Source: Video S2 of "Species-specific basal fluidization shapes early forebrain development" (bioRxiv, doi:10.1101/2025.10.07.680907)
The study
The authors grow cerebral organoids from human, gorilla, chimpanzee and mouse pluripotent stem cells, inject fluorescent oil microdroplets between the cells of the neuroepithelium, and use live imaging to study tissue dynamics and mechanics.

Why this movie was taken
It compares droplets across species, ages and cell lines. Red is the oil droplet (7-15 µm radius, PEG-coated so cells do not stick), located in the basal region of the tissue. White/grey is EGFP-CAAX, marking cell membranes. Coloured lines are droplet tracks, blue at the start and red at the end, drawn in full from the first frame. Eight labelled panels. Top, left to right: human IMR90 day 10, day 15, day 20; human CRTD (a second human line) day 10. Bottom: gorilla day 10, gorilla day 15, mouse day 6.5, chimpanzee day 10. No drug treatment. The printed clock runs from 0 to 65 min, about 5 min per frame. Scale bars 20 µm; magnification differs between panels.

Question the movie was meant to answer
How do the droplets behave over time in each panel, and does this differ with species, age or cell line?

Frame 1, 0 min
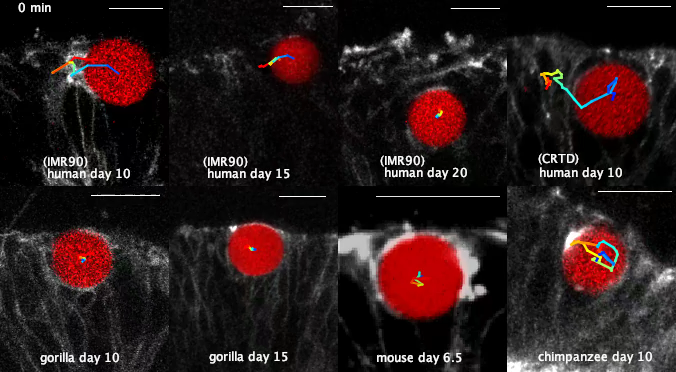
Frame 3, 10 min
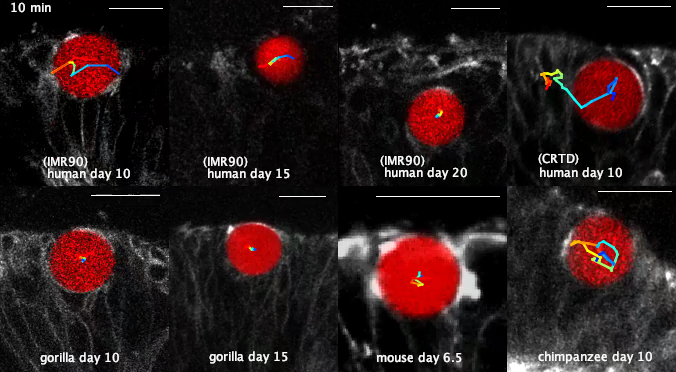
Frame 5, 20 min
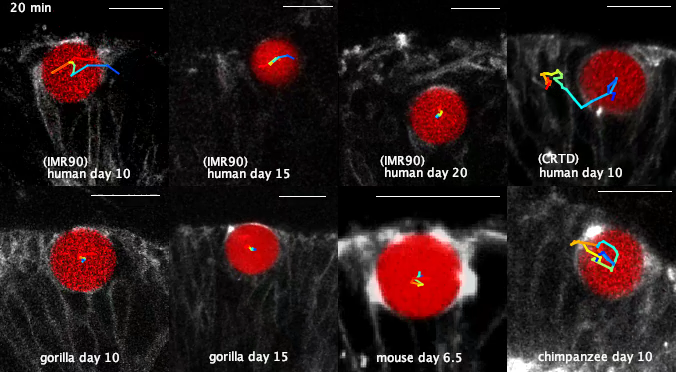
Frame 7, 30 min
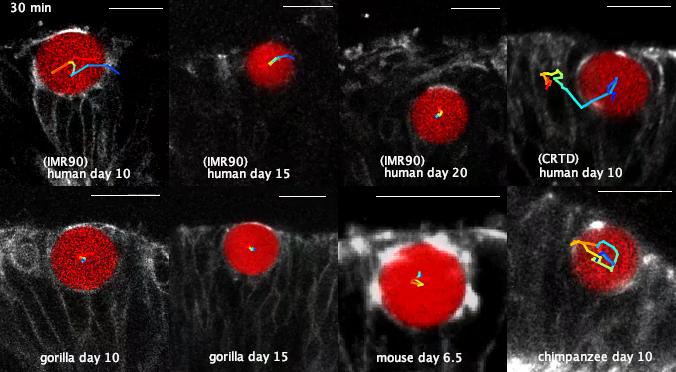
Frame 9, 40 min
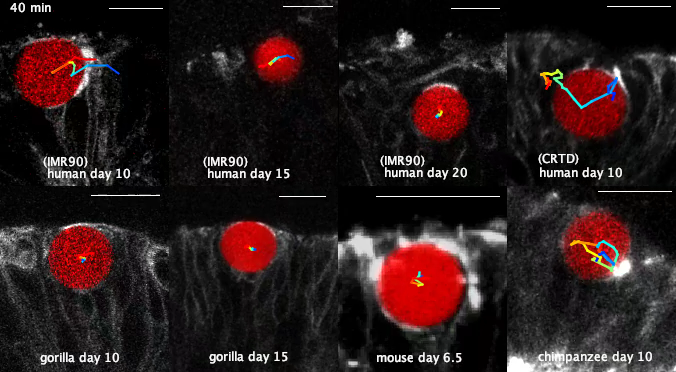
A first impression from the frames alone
The bright membrane structure appears to travel around the droplet in one rotational sense, rather than switching flanks at random. Seen: the brightest membrane is on the upper-left rim at 0-5 min, fades, is near the basal top at 20-30 min, on the lower right at 35-45 min, beneath at 50-55 min, on the lower left at 60 min and on the left flank at 65 min. In the displayed plane this is an ordered, nearly complete clockwise circuit. The 35-65 min part looks continuous. It also moves in absolute position, by roughly 10 µm toward the opposite flank between about 45 and 65 min, so the droplet sliding past a fixed object does not fully explain it. The jump from top to lower right between 30 and 35 min is much faster and may be a second structure. Established: some embryonic cells make blebs that propagate around their periphery (circus movements), and cortical actin waves can travel along membranes. Inference: one blebbing or motile cell may be crawling around the inert sphere, or a protrusive wave may be travelling along the cells that wrap it. The changing side of the push would then help explain the droplet's turning path. My notes treated this only as flank switching.

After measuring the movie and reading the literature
Bright membrane shifts around a wandering oil droplet
Beside one oil droplet in a chimpanzee brain organoid, the brightest cell membrane changes sides with the droplet's own wandering, lying roughly opposite to where the droplet has gone in 12 of 14 frames, and it travels smoothly around the droplet only during the last 20 minutes; why is untested.

What cannot be tested comes first. Whether the membrane or the droplet moves first, and whether a single cell carries the signal, cannot be decided from one plane every 5 min with all cells labelled. Everything below describes one chimpanzee droplet over 14 frames.

The first reader saw the brightest membrane make a nearly complete clockwise circuit. Part of this holds. The rim signal is one-sided in most frames, and from 45 to 65 min it turns clockwise in 4 of 4 steps, 157 degrees in all. The main blob shifts about 11.5 µm in the tissue, and a fixed object passed by the droplet would turn only about 30 degrees. None of the 7 other panels has a comparable run.

The circuit does not hold. Apart from the 30-35 min jump, 8 of 12 steps are clockwise and 4 are not. The jump is to nearly the opposite side and has no definable sense. Clusters are separate at 50, 60 and 65 min, and a faint spot at 5 min lies where the 35 min blob appears.

A simpler pattern is that bright membrane lies opposite to the droplet's displacement in its pocket: within 45 degrees in 12 of 14 frames, mean cosine 0.86. When the rim turns 157 degrees, the opposite-to-droplet direction turns 139; in the jump the two swing 135 and 124.

Much speaks for caution. Without drift correction the cosine is 0.64 (p = 0.034). With each half's own mean it is 0.14 and then 0.69. Human CRTD day 10 agrees over the whole movie (0.87) but not in halves (-0.02, 0.48). Human IMR90 day 10 and day 15 fail, so 2 of 4 fast droplets and 2 of 8 overall show it clearly. Gorilla day 15 is borderline. The NCAD droplet of Video S4 does not show it. Rim brightness does not rise significantly with displacement, and the last step (0.42) and next step (0.01) are poorly matched. The flank before a large step lies behind it in only 3 of 8 cases.

I therefore hold, at about 50% and for this droplet, that the apparent circling mostly follows the droplet's path. Gathering of membrane in vacated space, or pushing from it, is inference. A local protrusive front at 45-65 min remains possible; a single cell making the whole circuit is unlikely.

The paper plots droplet tracks, speed, position, direction and stress, not the rim (Figures 2 and 5). Figures S2 and S5 were not viewed. The nearest known work is the preprint's own account of droplets moved by neighbours through basal spaces. My searches for circus movements found nothing usable.

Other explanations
1. Neighbours push the droplet from changing sides (same geometry, active cause; not separable from the best reading). For: rim matches the excursion 5 min later (0.79) better than 5 min earlier (0.52); CRTD 0.86 against 0.64. Against: the flank before a step over 1.5 µm lies behind that step in 3 of 8 cases (-0.36, 0.85, 0.88, -0.78, -0.60, -0.11, -0.46, 0.17; positive means behind), and only 2 strongly; an excursion lags its velocity, so the lag is not proof.
2. One motile or blebbing cell, or a protrusive wave: about 15% for 45-65 min, under 5% for the whole circuit. For: 4 of 4 same-sense steps, 11.5 µm movement. Against: separated clusters, reversals, near-opposite jump, rim turning with droplet position.
3. Different cells entering the one displayed plane, or sites lighting up again in place: about 25%. For: the 5 and 35 min coincidence, separate clusters, failure of the opposite-side relation in most panels. Against: steady radius; does not predict 12 of 14 alignment.
4. Drift or display artefact: under 5%. Drift is 0-2 px per step, though the strength of the alignment does depend on the correction (0.64 to 0.86).

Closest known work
Nearest: the source preprint 10.1101/2025.10.07.680907 (opened). Same: the same droplets, moved by neighbours through basal spaces. Left as new: only the description that rim membrane lies opposite to droplet displacement in 2 of 8 droplets, plus one 20 min smooth run.
PMC4309187, interkinetic migration review (opened, keyword passages): cites passive nuclear displacement by neighbours; no droplet.
PMC12273642 (opened, keyword passages): blebbing and surface fluctuations in zebrafish gastrulation; nothing on an inert object in those passages.
PMC9337749, bleb review (opened; no match for circus, rotat, circumferen).
PMC3101991, Kosodo 2011: tried, not in the open collection.
PMC12111861 (search abstract only): actin waves in frustrated phagocytosis, macrophages, flat target.
Circus movements: recalled only; checks returned no paper on them.

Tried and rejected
Fixed object plus sliding droplet explains about 30 of 157 deg. Drift too small to make the turn; radius steady. Went against my reading: split halves, uncorrected frame, IMR90 day 10 and 15, last-step and next-step tests, rim brightness. Remaining panels, tissue frame: IMR90 day 20 0.08, gorilla day 10 -0.10, gorilla day 15 0.73 (p = 0.07; halves 0.07, -0.04; past-only reference 0.19), mouse 0.23 (p = 0.04). Slow droplets move little, so the test is weak there. Drift estimate for IMR90 day 10 looked unreliable; both frames fail. NCAD droplet in S4: rim between -31 and +4 deg, relation 0.07. Droplet-in-tissue and circus-movement searches mostly returned unrelated papers.

